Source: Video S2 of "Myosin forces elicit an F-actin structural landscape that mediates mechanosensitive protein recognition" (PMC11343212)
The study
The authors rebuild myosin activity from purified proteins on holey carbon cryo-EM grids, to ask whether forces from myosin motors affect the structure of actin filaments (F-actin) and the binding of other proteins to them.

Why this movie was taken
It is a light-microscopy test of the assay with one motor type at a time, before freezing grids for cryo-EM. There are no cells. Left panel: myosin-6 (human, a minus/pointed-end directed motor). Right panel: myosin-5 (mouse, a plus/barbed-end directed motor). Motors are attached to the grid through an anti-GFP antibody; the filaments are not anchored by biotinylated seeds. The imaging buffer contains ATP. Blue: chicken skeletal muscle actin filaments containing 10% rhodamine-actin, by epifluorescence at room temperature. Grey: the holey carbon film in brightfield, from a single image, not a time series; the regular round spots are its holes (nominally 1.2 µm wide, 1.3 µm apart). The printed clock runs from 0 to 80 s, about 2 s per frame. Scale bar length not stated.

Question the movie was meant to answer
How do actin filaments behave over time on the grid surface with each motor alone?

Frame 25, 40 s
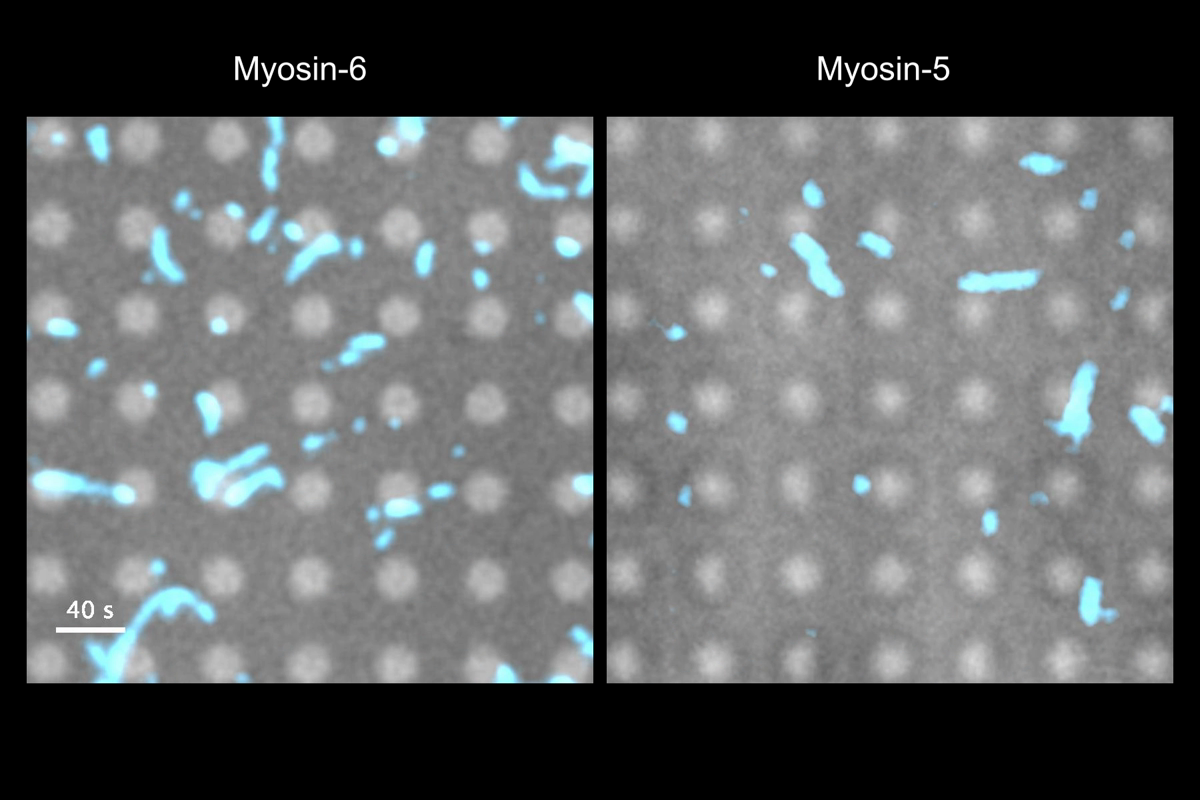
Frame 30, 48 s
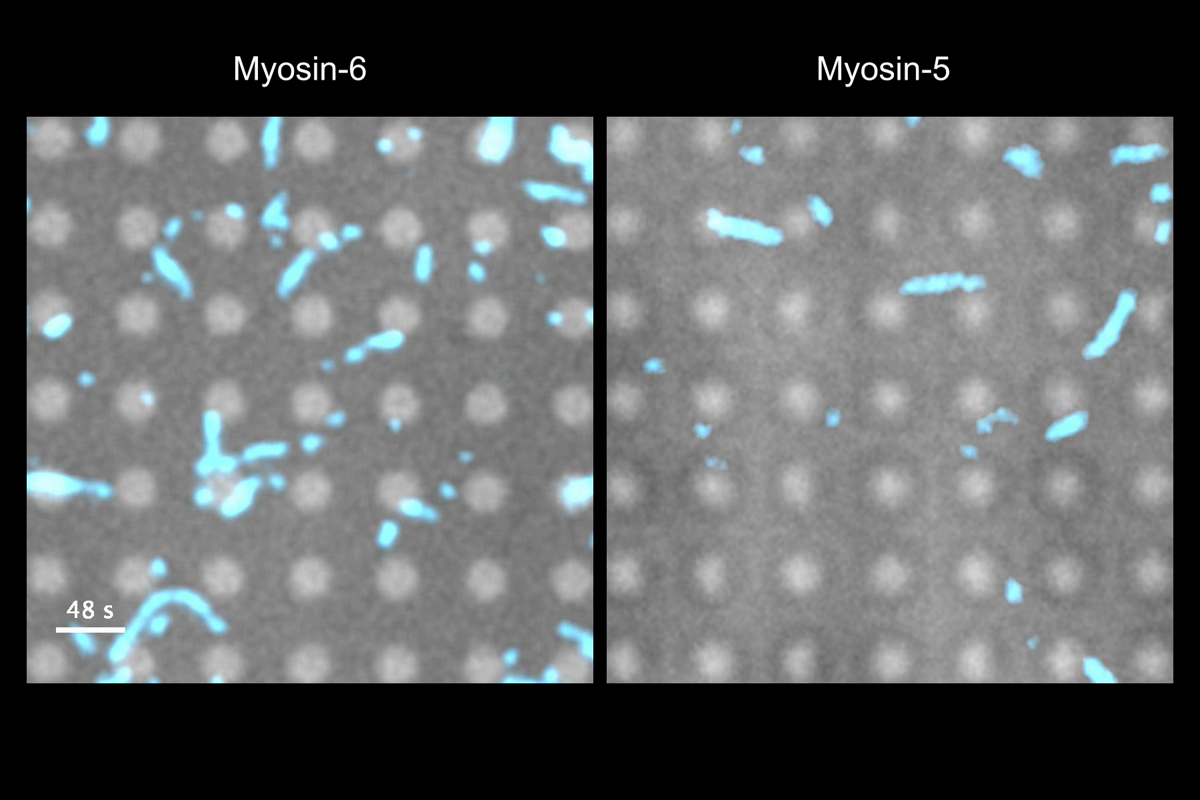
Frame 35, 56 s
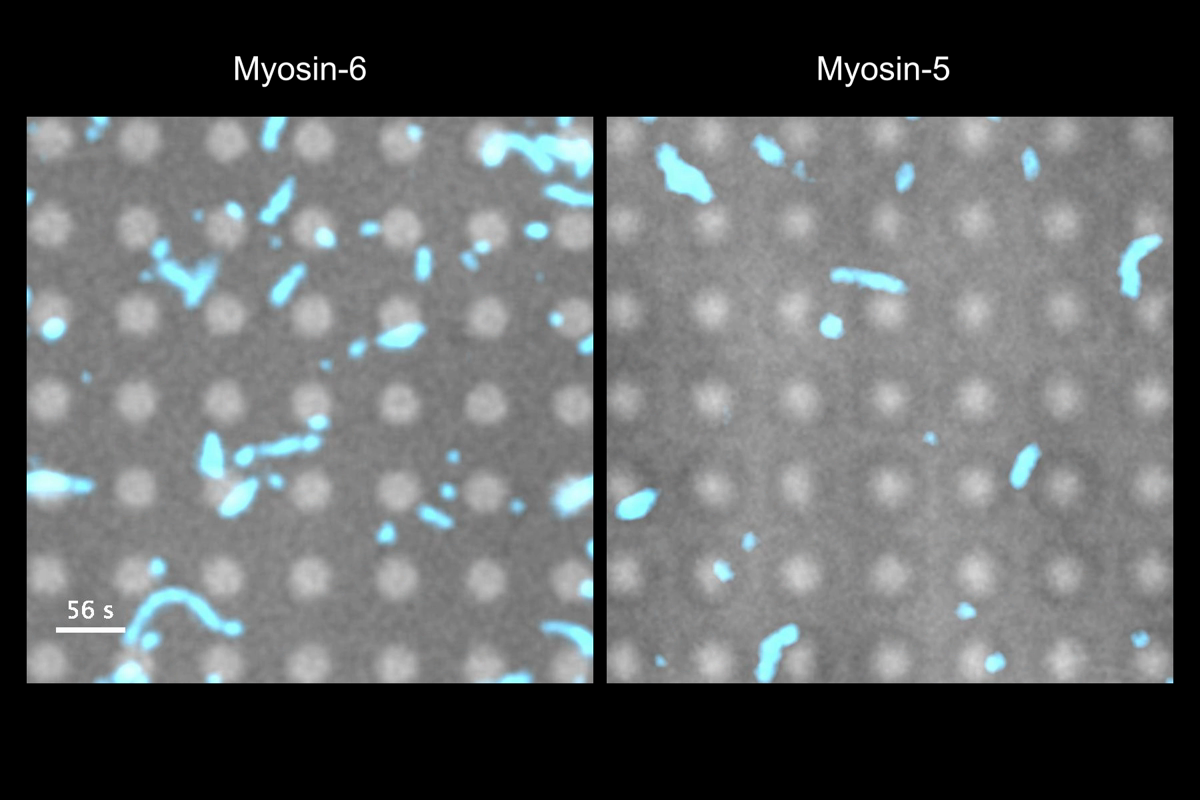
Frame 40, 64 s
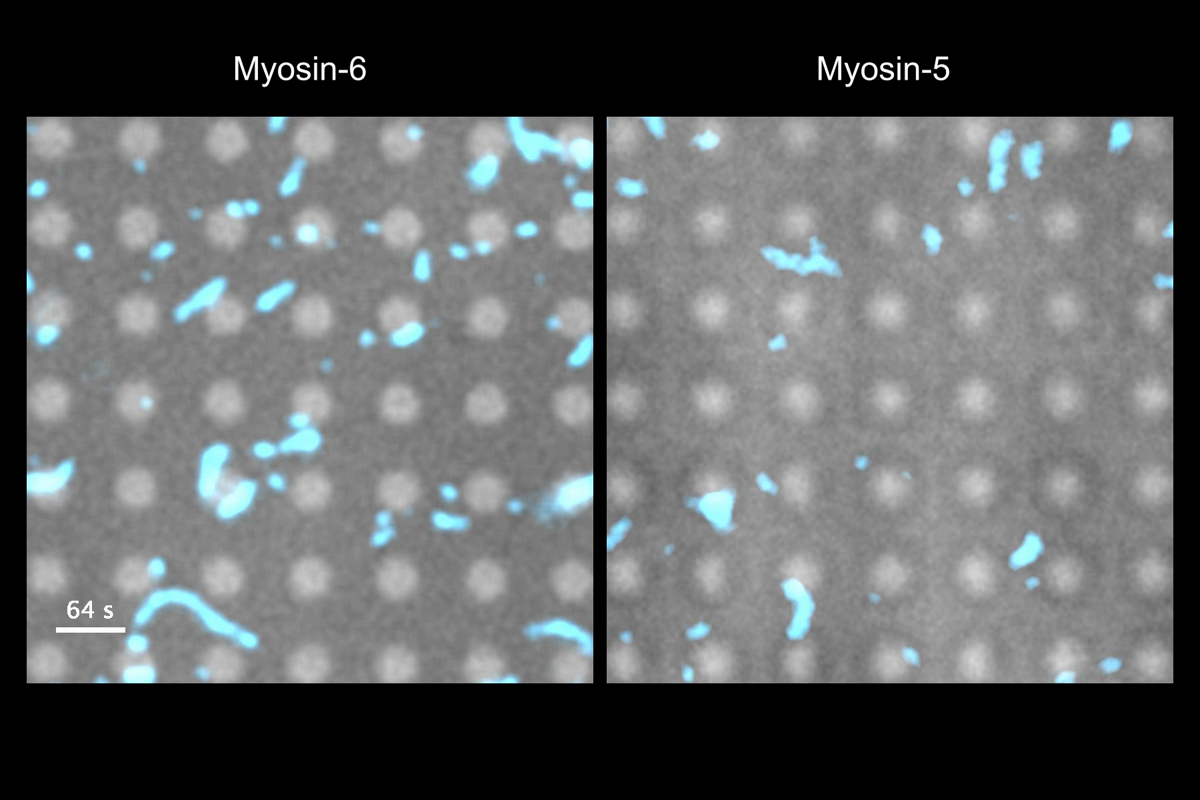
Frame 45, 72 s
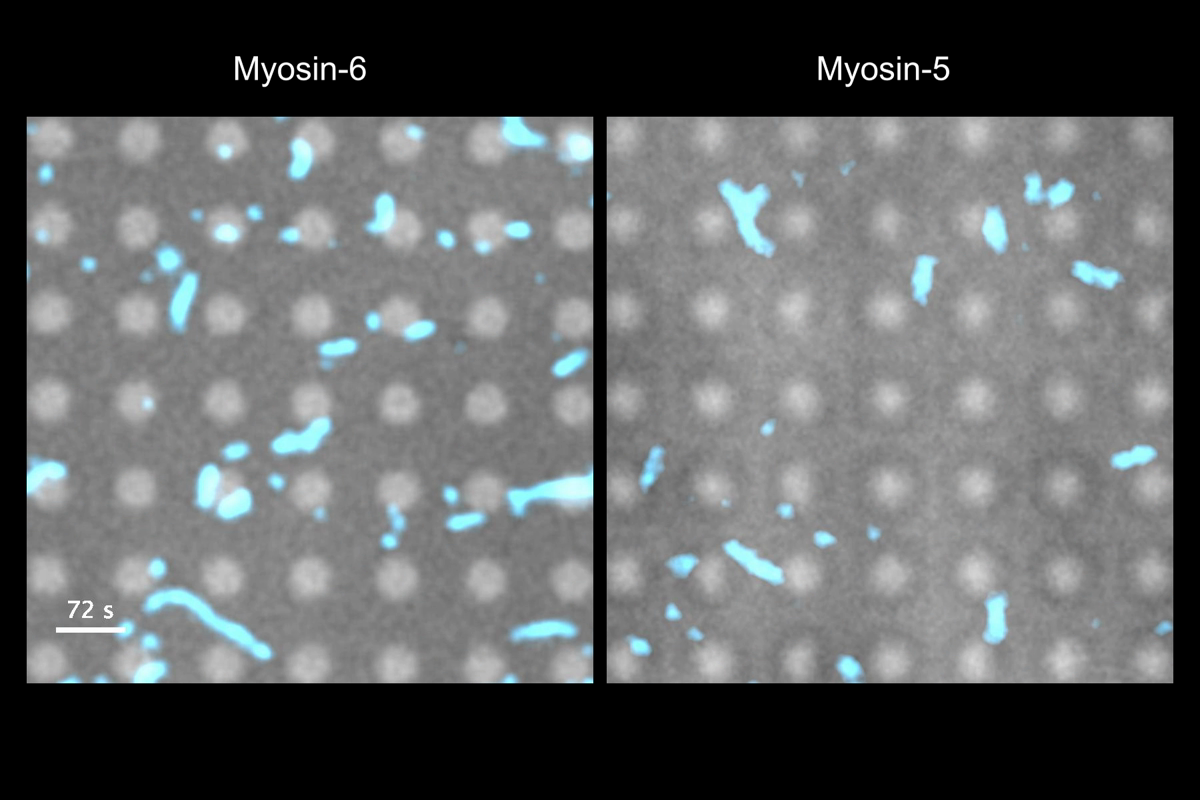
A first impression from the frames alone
A gliding filament leaves a line of pieces behind it, one fixed and one following. Seen: an S-shaped body at 30 s becomes, by 38-44 s, a bright leading body, a smaller follower and a faint spot, all nearly in line. The faint spot keeps its place to 80 s, while the follower creeps after the leader. Inference: a rear held by inactive motors or carbon could have been pulled off or broken as the front was driven on. Overlapping filaments of different mobility would look similar. The pattern matters because it could tie motor force to filament breakage and to the field ending in more, smaller pieces.

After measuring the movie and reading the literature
Fixed dot predates the filament that "dropped" it
The faint dot that one moving actin filament seems to leave behind was already at that spot before the filament arrived, and whether the two moving pieces are one broken filament or two that slid apart cannot be settled from this movie.

Untested first: whether leader and follower were one filament needs unsaturated intensity or two-colour actin, and neither can be had from this clipped display. What follows concerns one event.

The reader saw a filament on myosin-6 leave a line of pieces: a leader, a follower and a faint dot that never moves. All three are there, nearly in line, at 38-54 s. The dot, however, was not left by the filament. At clock 0, before the filament reaches the place, a blob sits at (325,366); after the filament has gone the dot sits at (326,364). Its early signal is 39-43 units against 0.02 +/- 0.23 on bare carbon, slightly below its later 52-64. The filament covers it from about 6 s to 32 s, and the rear passes it at about 2.9 px/s without pausing. So, in this 1 event, the dot is a speck that was already stuck there. Whether it is actin, and what holds it, is untested.

Other immobile sites exist: 16 detections on the myosin-6 side and none on the myosin-5 side. Only 3 of the 16, this one included, are seen both before and after a filament covers them; several others are dark first and appear later. I therefore do not claim that dots in general predate the filaments, nor that the motor explains the panel difference.

The follower and leader do separate. From 36 to 54 s the rear slows to 0.55 px/s while the front continues at 2.4 px/s. A held rear and a break would do this. So would two overlapping filaments of unequal speed. For overlap: the body is two-lobed at about 6-20 s, one arc at 22-28 s, and two-lobed again; its centre-line length falls from 63 to 42 px and returns to 53-54 px; the follower later takes its own path. Against overlap: area on carbon stays flat through separation (747, 771, 769 px). My earlier 41% rise was produced by the leader entering a bright hole. Defocus early on and a bend that straightens could also alter length. I keep overlap at 55% and a break at 35%.

The paper reports gliding for single motors in this video and severing in Videos S3 and S4; I found no mention of this event. Motor-driven fragmentation is known, including stress between driving and resisting rigor heads (PMC4995457). Nothing here adds a demonstrated case: the "one fixed piece" is pre-existing, and the moving pair is undecided.

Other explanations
1. One filament breaks between leader and follower: about 35%, not excluded. For: rear nearly stops while the front drives on, then a gap opens; carbon-only area is conserved. Against: dumbbell shape already present by about 6-20 s and centre-line length is not constant. Missing test: unsaturated raw intensity or two-colour actin; cannot be run on this file. 2. Fixed dot torn from this body: refuted by frames 1-3, unless the first speck was removed and another left within 2 px, under 5%. 3. Display or duplicate-frame ghost: the dot persists over many distinct exposures, under 2%. 4. Debris rather than actin: cannot be told.

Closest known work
Nearest opened: PMC4995457, HMM-driven filaments fragment stochastically, faster at low ATP, attributed to stress between force-bearing and resisting rigor heads; same mechanism as proposed, but myosin II and population statistics. PMC7948409 (opened): fragmentation in motility assays is well known; filaments resist extension and break at sharp turns. PMC6494787 (opened; abstract): dead heads may compromise motility. PMC3545444 (abstract only): myofilaments fragment membrane-bound actin. Left as new: nothing shown; at most one possible unanchored myosin-6 example.

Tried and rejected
Went against my reading: the +41% area rise I first took as overlap resolving is a hole effect; on carbon, area is flat, so overlap was lowered from 70% to 55% and breakage raised from 25% to 35%. Generalising to other dots: only 3 of 16 sites (326,364; 151,679; 511,679) show a dot before and after cover; others are uncovered with no earlier view, and some are dark first, e.g. (147,276), (159,564), (460,347), so dots landing or being shed elsewhere is not excluded. (151,679) and (145,679) may be one site. The M5 zero may reflect faster motion or display scaling and was not tested. Integrated intensity rejected: display clips. First immobile-dot search missed the target because its median background contained it; replaced by a check. Background-contaminated areas in a check replaced by; its path edges agree with the B-R kymograph.

